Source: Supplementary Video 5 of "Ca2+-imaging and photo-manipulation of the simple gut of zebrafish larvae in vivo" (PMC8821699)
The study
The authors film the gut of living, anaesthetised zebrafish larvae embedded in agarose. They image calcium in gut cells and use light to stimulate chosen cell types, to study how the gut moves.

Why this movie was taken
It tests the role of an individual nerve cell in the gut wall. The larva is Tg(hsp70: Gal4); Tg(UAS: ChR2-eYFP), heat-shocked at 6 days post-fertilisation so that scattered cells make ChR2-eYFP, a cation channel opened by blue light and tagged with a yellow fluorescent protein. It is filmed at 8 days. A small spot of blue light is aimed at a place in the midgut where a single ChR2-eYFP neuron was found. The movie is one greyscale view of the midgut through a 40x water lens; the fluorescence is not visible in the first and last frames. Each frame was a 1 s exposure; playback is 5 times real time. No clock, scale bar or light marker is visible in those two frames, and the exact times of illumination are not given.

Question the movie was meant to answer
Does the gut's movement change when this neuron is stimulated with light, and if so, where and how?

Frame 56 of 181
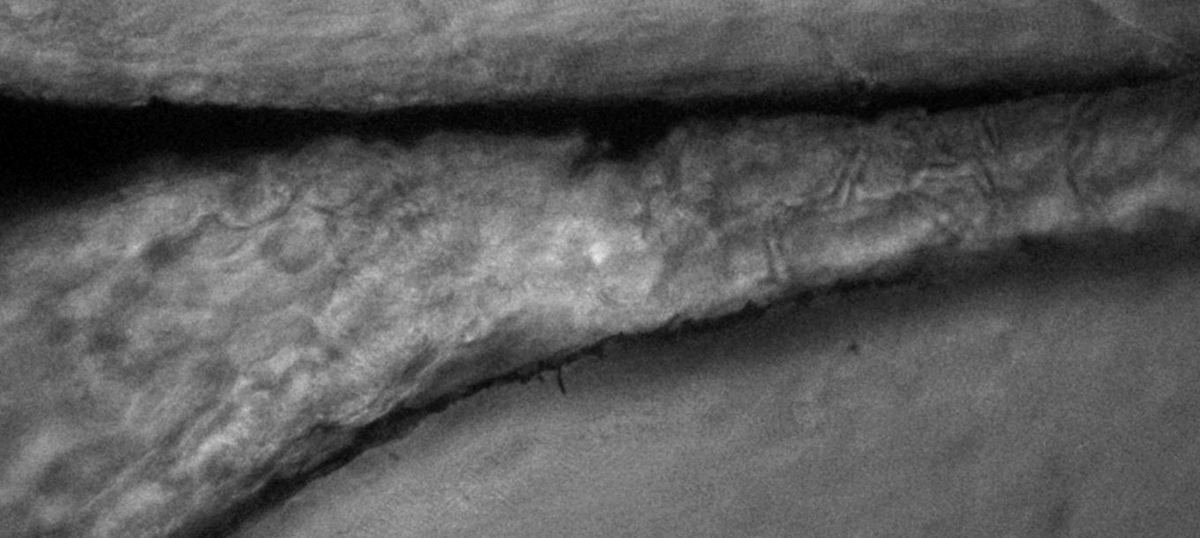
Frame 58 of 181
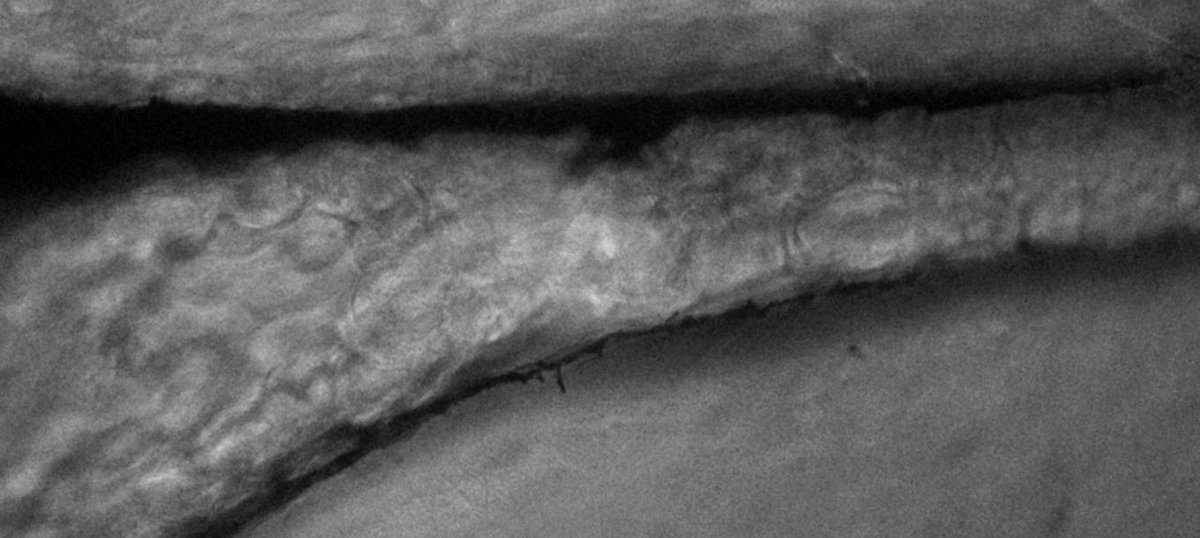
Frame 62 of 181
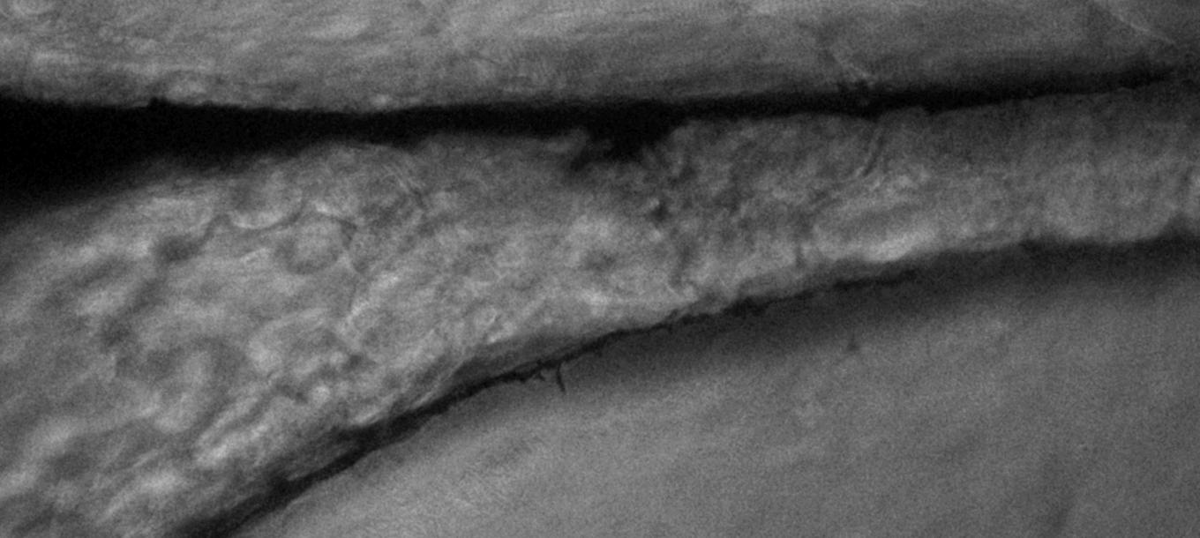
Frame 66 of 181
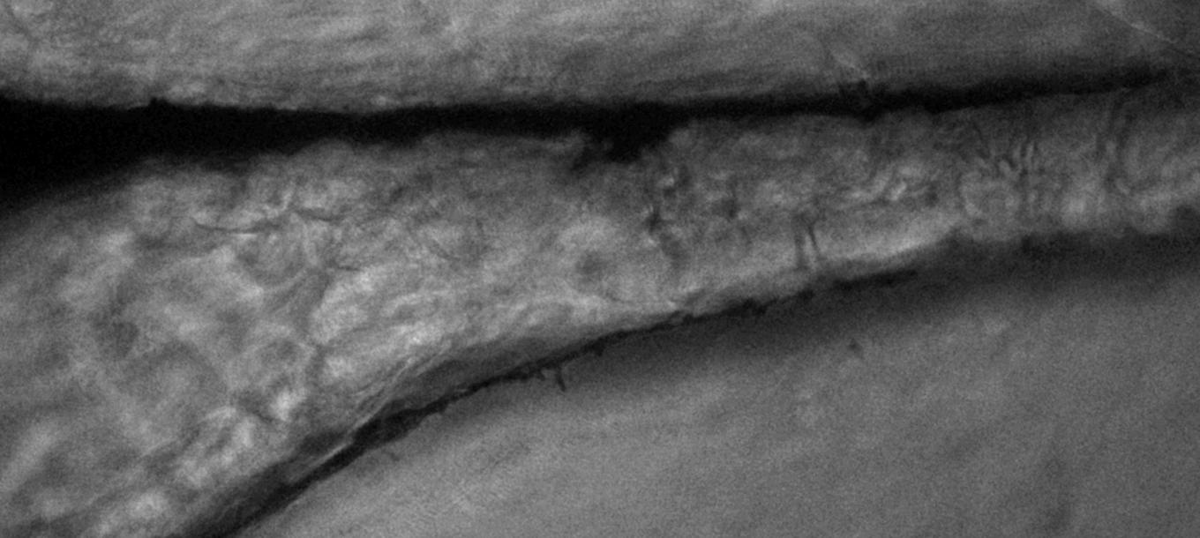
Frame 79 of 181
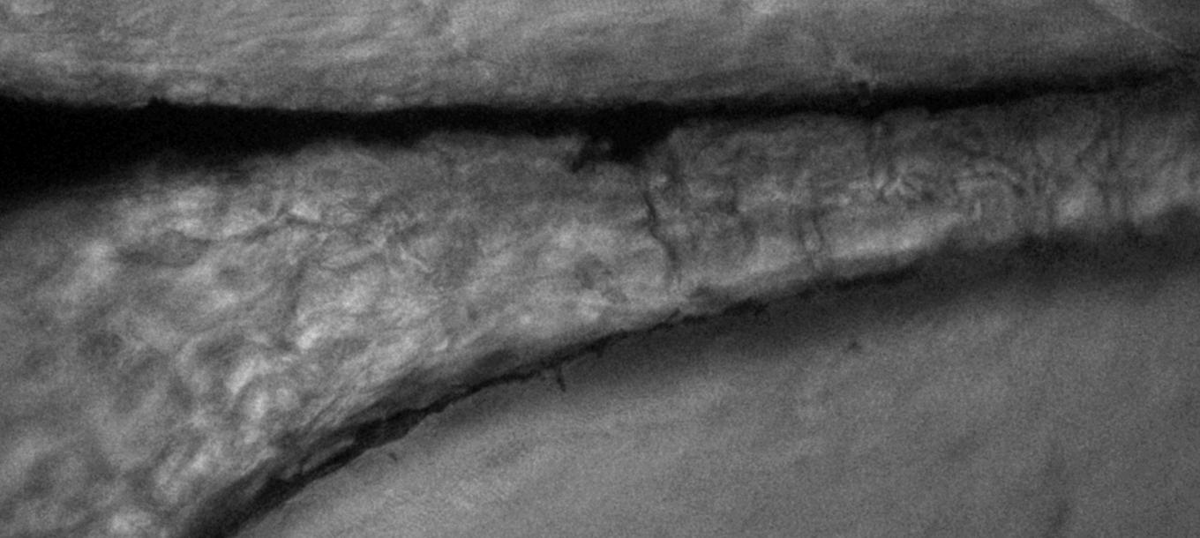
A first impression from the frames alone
Large anal sweeps occur only when the oral-side stretch is already contracted. Seen: the narrow tube widens near frames 9, 35, 60, 87, 114, 142 and 170, but the taper is clearly swept anally only with those near 60, 142 and 170. Near 9, 87 and 114 the taper hardly moves. The three sweeps fall inside a light period or within about 20 frames after one, while the oral stretch is short. This qualifies my earlier reading that the slow cycle alone carries the region. Inference: oral contraction plus anal relaxation is the arrangement of a propulsive reflex, so driving one neuron may convert a stationary cycle into a propulsive one.

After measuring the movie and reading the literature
Contracted gut swings further on each slow beat
In one fish larva, the three largest swings of the gut wall toward the anus (of seven slow beats) came when the stretch near a light-stimulated nerve cell was at its shortest; the wall swung back each time, and a larva in which gut muscle was lit instead also had larger swings, so a nerve-driven switch to propulsion is not shown.

What speaks against a strong claim comes first. There is one larva and seven beats, and no sham-light larva of this genotype, so the neuron's role cannot be tested. In Video 3 the matching prediction failed: the stretch oral to the spot was longer, not shorter, before larger beats.

The gut beats on its own. The narrow tube widens every 24-28 s and light does not visibly reset it. The first reader saw that the taper swings toward the anus only with three of seven beats. Tracking confirms it: 5, 3, 47, 15, 13, 25 and 67 px, and a second method agrees on the three. One tracked wall point did step about 7.6 px in the first sweep, but direct matching gave 0-2 px there and at five other points; a seventh mismatched. The third sweep is in the dark.

The three largest swings go with the three shortest lengths of a stretch in and just oral of the spot (149-161 px against 200 at rest). The beat five seconds after light onset, before much shortening, gives none. The largest comes 19 s after the second light, when the stretch had shortened again. The rank correlation is -0.86, or -0.78 with time held constant. But swings also grow with time (0.71), and among the three sweeps the order is wrong.

A propulsive reflex is not shown. The wall returns in about 10-20 s and contents are not followed. Part of each swing is recoil from a 40-50 px oral drag; yet wall further oral overshoots its rest position.

In Video 3, where circular muscle is driven, three of three beats during or at the end of light are large (50, 40, 60 px), against 22, 28, 24 and 46 px in the dark. In the GFP control one position is flat and the other has one raised beat (22 px) under light. A targeted neuron is therefore not needed for larger beats, though the control is not fully clean.

Fig. 6j of the source paper plots the first two sweeps as a V in each light period; the text mentions only oral contraction and does not link it to slow-wave-like movements. Oral contraction with anal relaxation and reciprocal axial motion are known in rabbit and mouse. I found no report of the beat-by-beat relation, in a limited search. My reading, at about 55%: ongoing contraction goes with a larger slow-beat stroke. Cause and mechanism are untested.

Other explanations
1. Elastic recoil only, 18%. The taper was dragged 40-50 px orally before each sweep, and the first two sweeps do not take it past rest. Against: x=330-450, near rest beforehand, overshoots by about 17-48 px, and the third sweep takes the taper 26 px past rest.
2. The neuron converts the beat into a polarised propulsive reflex (first reader), 10%. For: oral shortening with tube widening; slightly later half-rise anally (about 0.6-1 s from x=650 to 950, at or below the 1 s frame time). Against: the wall returns; no contents followed; looks graded; larger beats also with muscle stimulation.
3. Rising excitability with time, heat or light without ChR2, 16%. For: amplitude-time rho 0.71; one raised GFP beat under light (22 px). Against: partial rho -0.78 with time held constant; beats 87 and 114 fall back; GFP x=318 flat.
4. Drift or illumination artefact, 1%: direct matching 0-2 px at 6 of 7 wall points; the third sweep is in the dark.

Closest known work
Nearest: PMC8821699 (opened), the source paper: reports oral contraction and slow-wave-like movements separately and plots two of the three sweeps. Left as new: the beat-by-beat relation between shortening and swing size, including a sweep in the dark, in 1 larva.
PMC3997013 (opened, passages): rabbit colon, oral contraction with anal relaxation as a neuromechanical loop; same arrangement, but triggered by distension and with propulsion measured.
PMC10703907 (opened, passages): mouse small intestine, reciprocal longitudinal movement during peristalsis; no optogenetics.
PMC12346124 (opened, passages): zebrafish gut review; passages found do not mention this relation.
PMC10765034 (search abstract only, not opened): model of neural regulation of gastric slow waves and contractions.

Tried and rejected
Edge-gradient tube width was too noisy, replaced by band brightness. A parallel flow run returned nothing, rerun serially. Video 7 tracks were unusable; main-movie tracks at x>900 drift after frame 50 and were not relied on for strain. The prediction that axial shortening precedes larger beats in Video 3 was tested and came out opposite (rho +0.89). My earlier statement that wall points did not step by more than about 2 px was wrong for one flow track and is corrected. Tests that cannot be run: sham light in this genotype, repeat larvae, light at chosen phases, luminal beads.

